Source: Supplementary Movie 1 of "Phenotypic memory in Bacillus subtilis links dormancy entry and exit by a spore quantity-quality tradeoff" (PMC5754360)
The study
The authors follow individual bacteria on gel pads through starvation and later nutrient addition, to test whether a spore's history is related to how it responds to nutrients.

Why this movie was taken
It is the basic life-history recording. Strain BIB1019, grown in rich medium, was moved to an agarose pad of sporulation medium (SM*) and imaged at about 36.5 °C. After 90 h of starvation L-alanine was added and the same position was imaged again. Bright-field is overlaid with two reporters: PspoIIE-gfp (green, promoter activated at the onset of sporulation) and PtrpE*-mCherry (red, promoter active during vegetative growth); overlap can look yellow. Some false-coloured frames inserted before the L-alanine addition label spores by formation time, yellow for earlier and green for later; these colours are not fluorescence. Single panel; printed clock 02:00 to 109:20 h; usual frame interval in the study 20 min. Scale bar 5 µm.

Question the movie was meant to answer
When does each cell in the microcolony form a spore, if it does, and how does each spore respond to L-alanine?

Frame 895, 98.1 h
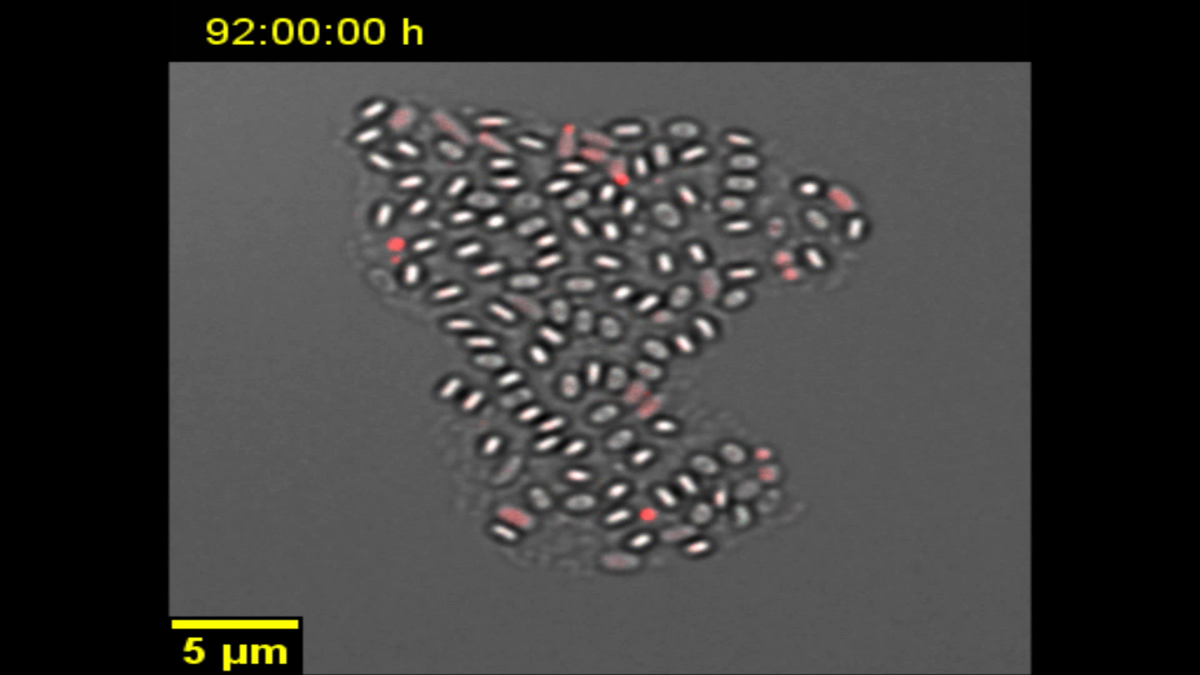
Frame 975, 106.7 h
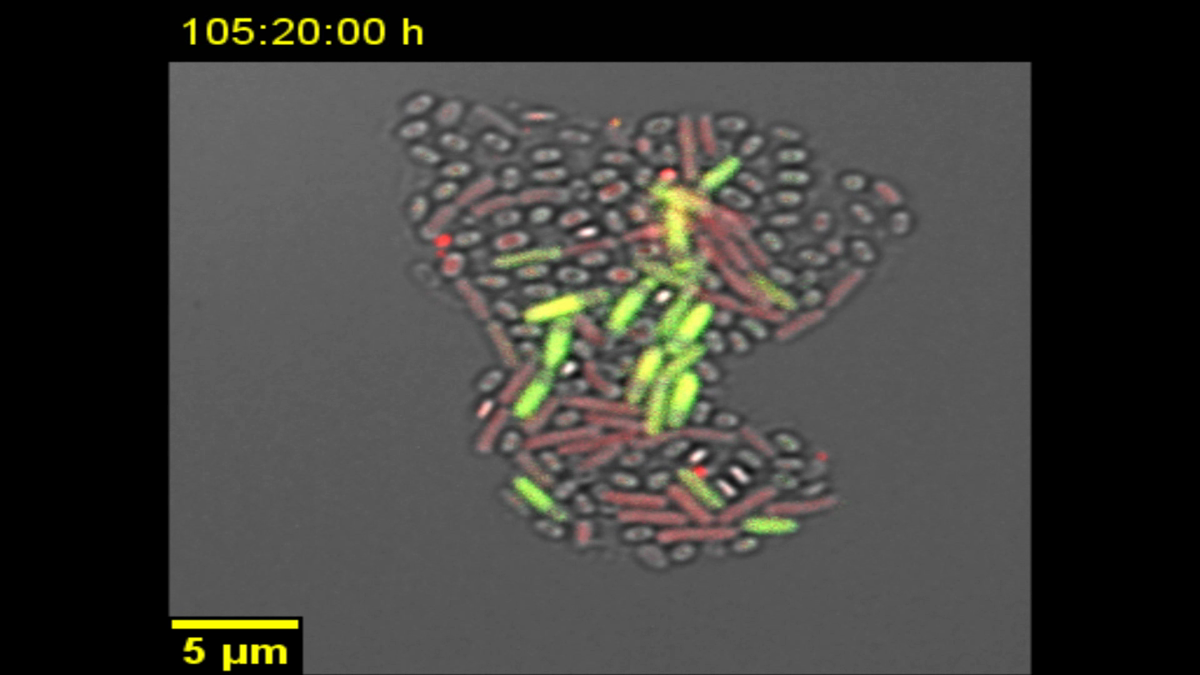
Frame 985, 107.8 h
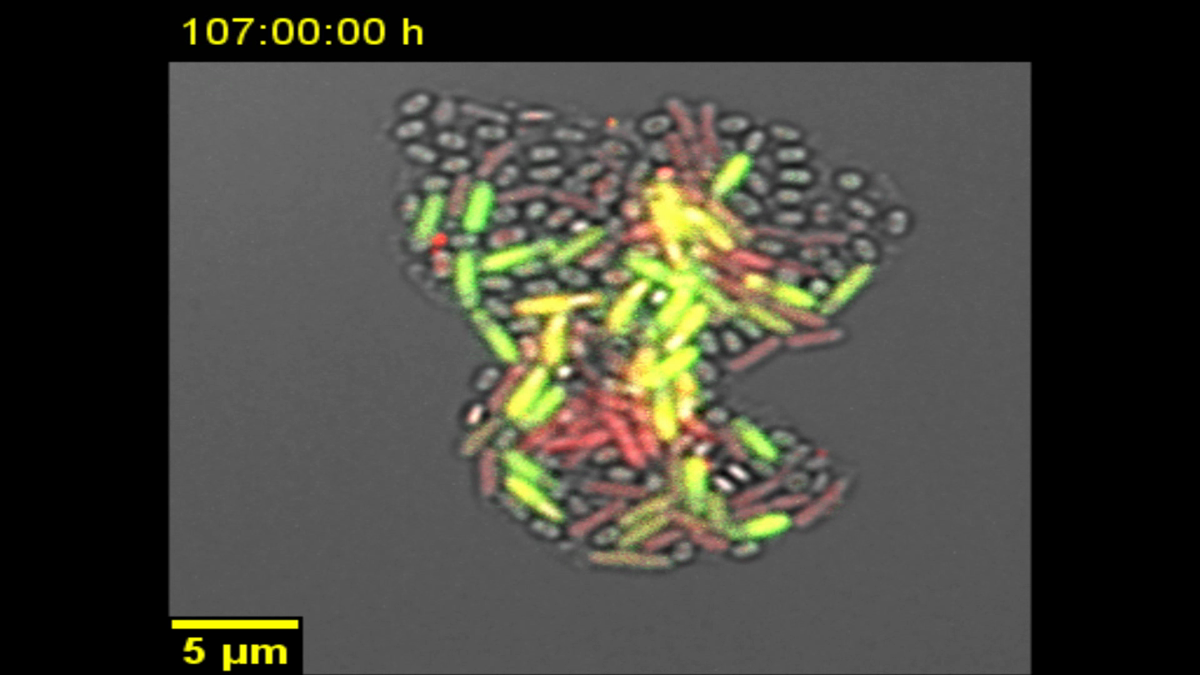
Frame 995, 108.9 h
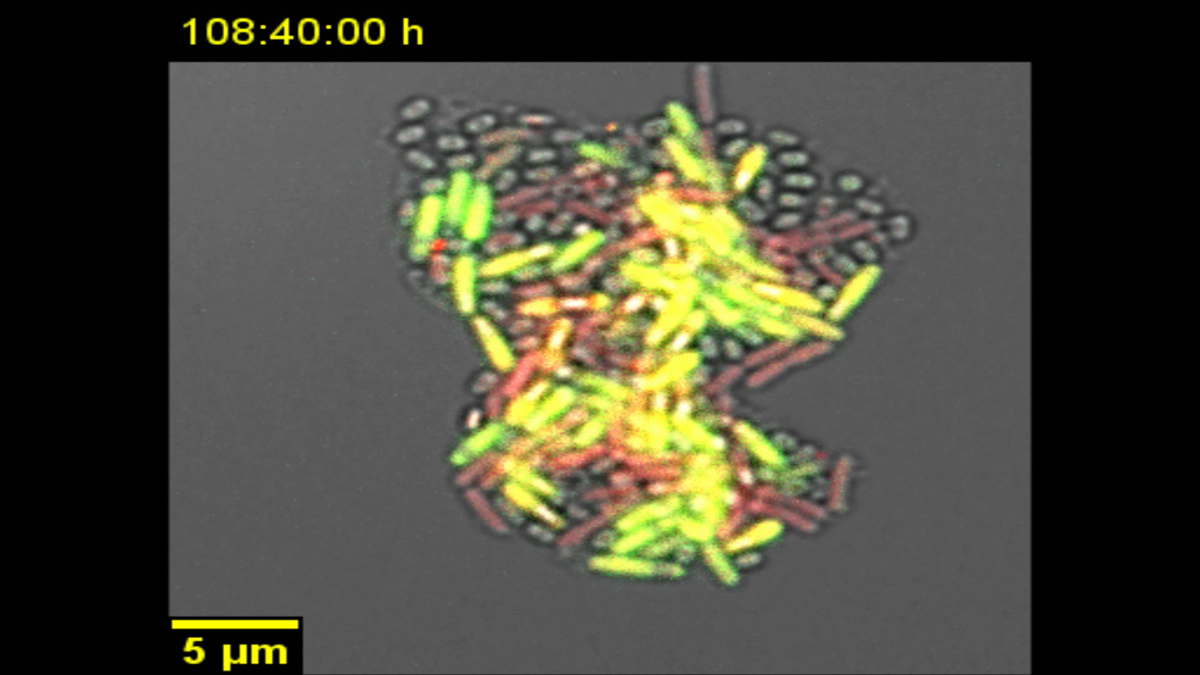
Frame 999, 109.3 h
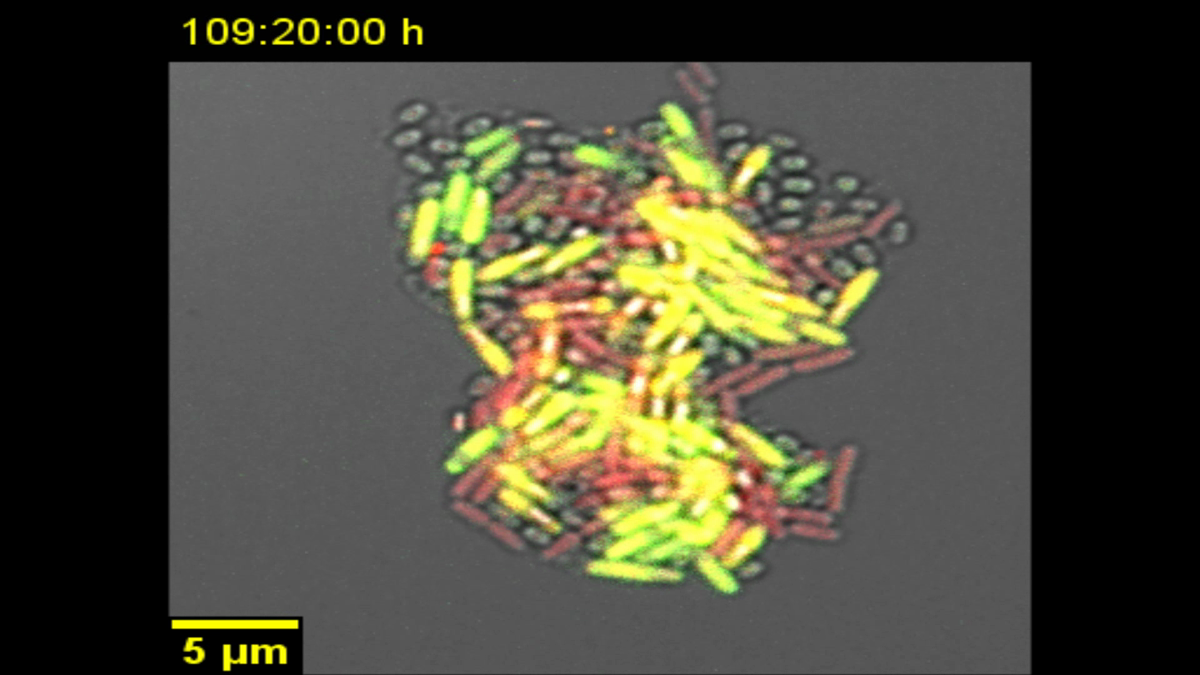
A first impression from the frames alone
Germination and outgrowth depend on formation time to different degrees: late spores germinate with a short delay but almost none revive. Frames: at 92:00 about 22 of 35 early spores, but only eight to ten of 65 late ones, had lost refractility. By 94:20 it was 33 of 35 and about 54 of 65. A clear PtrpE*-mCherry rise followed in about 14 spores, all early. Most of the other germinated spores stay oval for over 10 h. Formation time thus appears as a modest delay in germination and a near-complete bias in outgrowth. L-alanine alone strips dormancy from most late spores without visible return to growth, which could be costly. Inference: the outgrowth limit may be a stored enzyme such as alanine dehydrogenase, which published work links to L-alanine outgrowth (PMC7784978). Lineage, position and resting time remain confounded.

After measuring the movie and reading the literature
Late spores wake but do not regrow
In this one colony, L-alanine woke 58 of 65 late-formed and all 35 early-formed Bacillus subtilis spores, but a growth gene came back on in 14 early spores and in no late one, which is the published main result of the study the movie comes from.

What cannot be tested here comes first: Ald level, lineage and viability of stalled spores are not measured in this movie, and it is one colony.

The first reader's description is accurate. The false-coloured frame gives 35 early and 65 late spores. At 92:00 h, 22 of 35 early but 8 of 65 late spores had lost refractility; by 94:40 it was 33 of 35 and 53 of 65, and by 100:40 35 and 58, no longer a significant difference. Return of the vegetative reporter is different: 14 of 35 early spores, 0 of 65 late (p=5e-8). The authors circle eight outgrowers, all early and all among the 14.

Position does not account for this: early spores and especially risers lie nearer the centre (p=0.04, p=0.016), yet the bias holds within distance strata (p=5e-5). Germination speed is harder to exclude from this movie alone. Among spores already germinated at 92:00, 10 of 22 early and 0 of 8 late rose (p=0.029), but for circled outgrowth the contrast is 6 of 22 to 0 of 8 (p=0.16). A rank test of red rise over all spores was also not significant (p=0.12), because late spores drift slightly upward.

By eye, uncounted, Movies 2 and 6 repeat the pattern; the ald knockout in Movie 4 does not grow and Ald induction in Movie 5 lets late spores grow.

This is the main message of the source paper. Fig. 2c shows this colony with the same circles and Fig. 2d no late events with L-alanine; Fig. 3b plots the delay; Suppl. Fig. 1 equal final germination; Fig. 4 separates outgrowth from germination. Knockout and induction identify Ald, which does not alter germination kinetics. Storage and well-mixed culture are addressed in Fig. 6, where late spores do revive with L-alanine at about 0.2 against 0.5, so the near-complete bias belongs to pad-grown spores. The cost is in the Discussion. PMC7784978 refers back to this paper.

Left over is a small count: six reporter-raising early spores are not circled. One left its coat late; five were still oval at 106:00. Slowness is the simplest reading, and Fig. 1 already pictures red germinated spores. The finding is real, its Ald inference is supported by the paper, and it is already published there.

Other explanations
1) Slow germination alone causes the failure: against, 58/65 late spores germinated and 0 rose, and within early spores germinating by 92:00 did not predict a rise (p=0.49); pre-germinated spores show the same bias (Fig. 4d). The matched test here is weak (above). About 3%. 2) Position: for, early spores lie nearer the centre (median 122 v 155 px, p=0.04) and risers nearer than non-rising early spores (p=0.016), uncorrected; in the outermost quartile 0/6 early rose. Against as main cause, the stratified test and 24 late spores within 45 px of a riser, 22 germinated, 0 rose. About 4% as main cause; may modify. 3) Shorter resting time: not testable here; against, early spores still revive more after 1, 10 and 120 days (Fig. 6c). About 2%. 4) Lineage: not tested here; against as sole cause, Ald induction reverses the bias. 5) Imaging artefact: frame 903 defocused and focus varies; against, stable counts over thresholds and individually visible rises. Below 1%.

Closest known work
PMC5754360 (source, opened): same colony, observation and explanation. PMC7784978 (opened in passages): same group; most spores germinate with L-alanine but few grow out, early spores revive better than late; differs in strains and fitness focus and refers to the source for Ald. PMC3607599 and PMC7407067: not opened, search openings only; revival heterogeneity and proteome, no formation time in those openings. Left as new: only a count, five early spores that raise the reporter and were still oval at 106:00.

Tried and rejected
Rank test of red rise over all spores: p=0.12, not significant; late spores show a small diffuse rise (up to 17 grey levels) and most early ones none, so I use the bimodal count. Germination-matched test with authors' circles: 6/22 v 0/8, p=0.16, not significant. Germinating by 92:00 does not predict a rise within early spores (p=0.49). Idea that the first growing cells are leftover vegetative cells: rejected, they emerge from early spore 25 while two neighbouring red cells stay put. My earlier statement that uncircled risers stay closed is narrowed from six to five, since spore 26 escapes late.

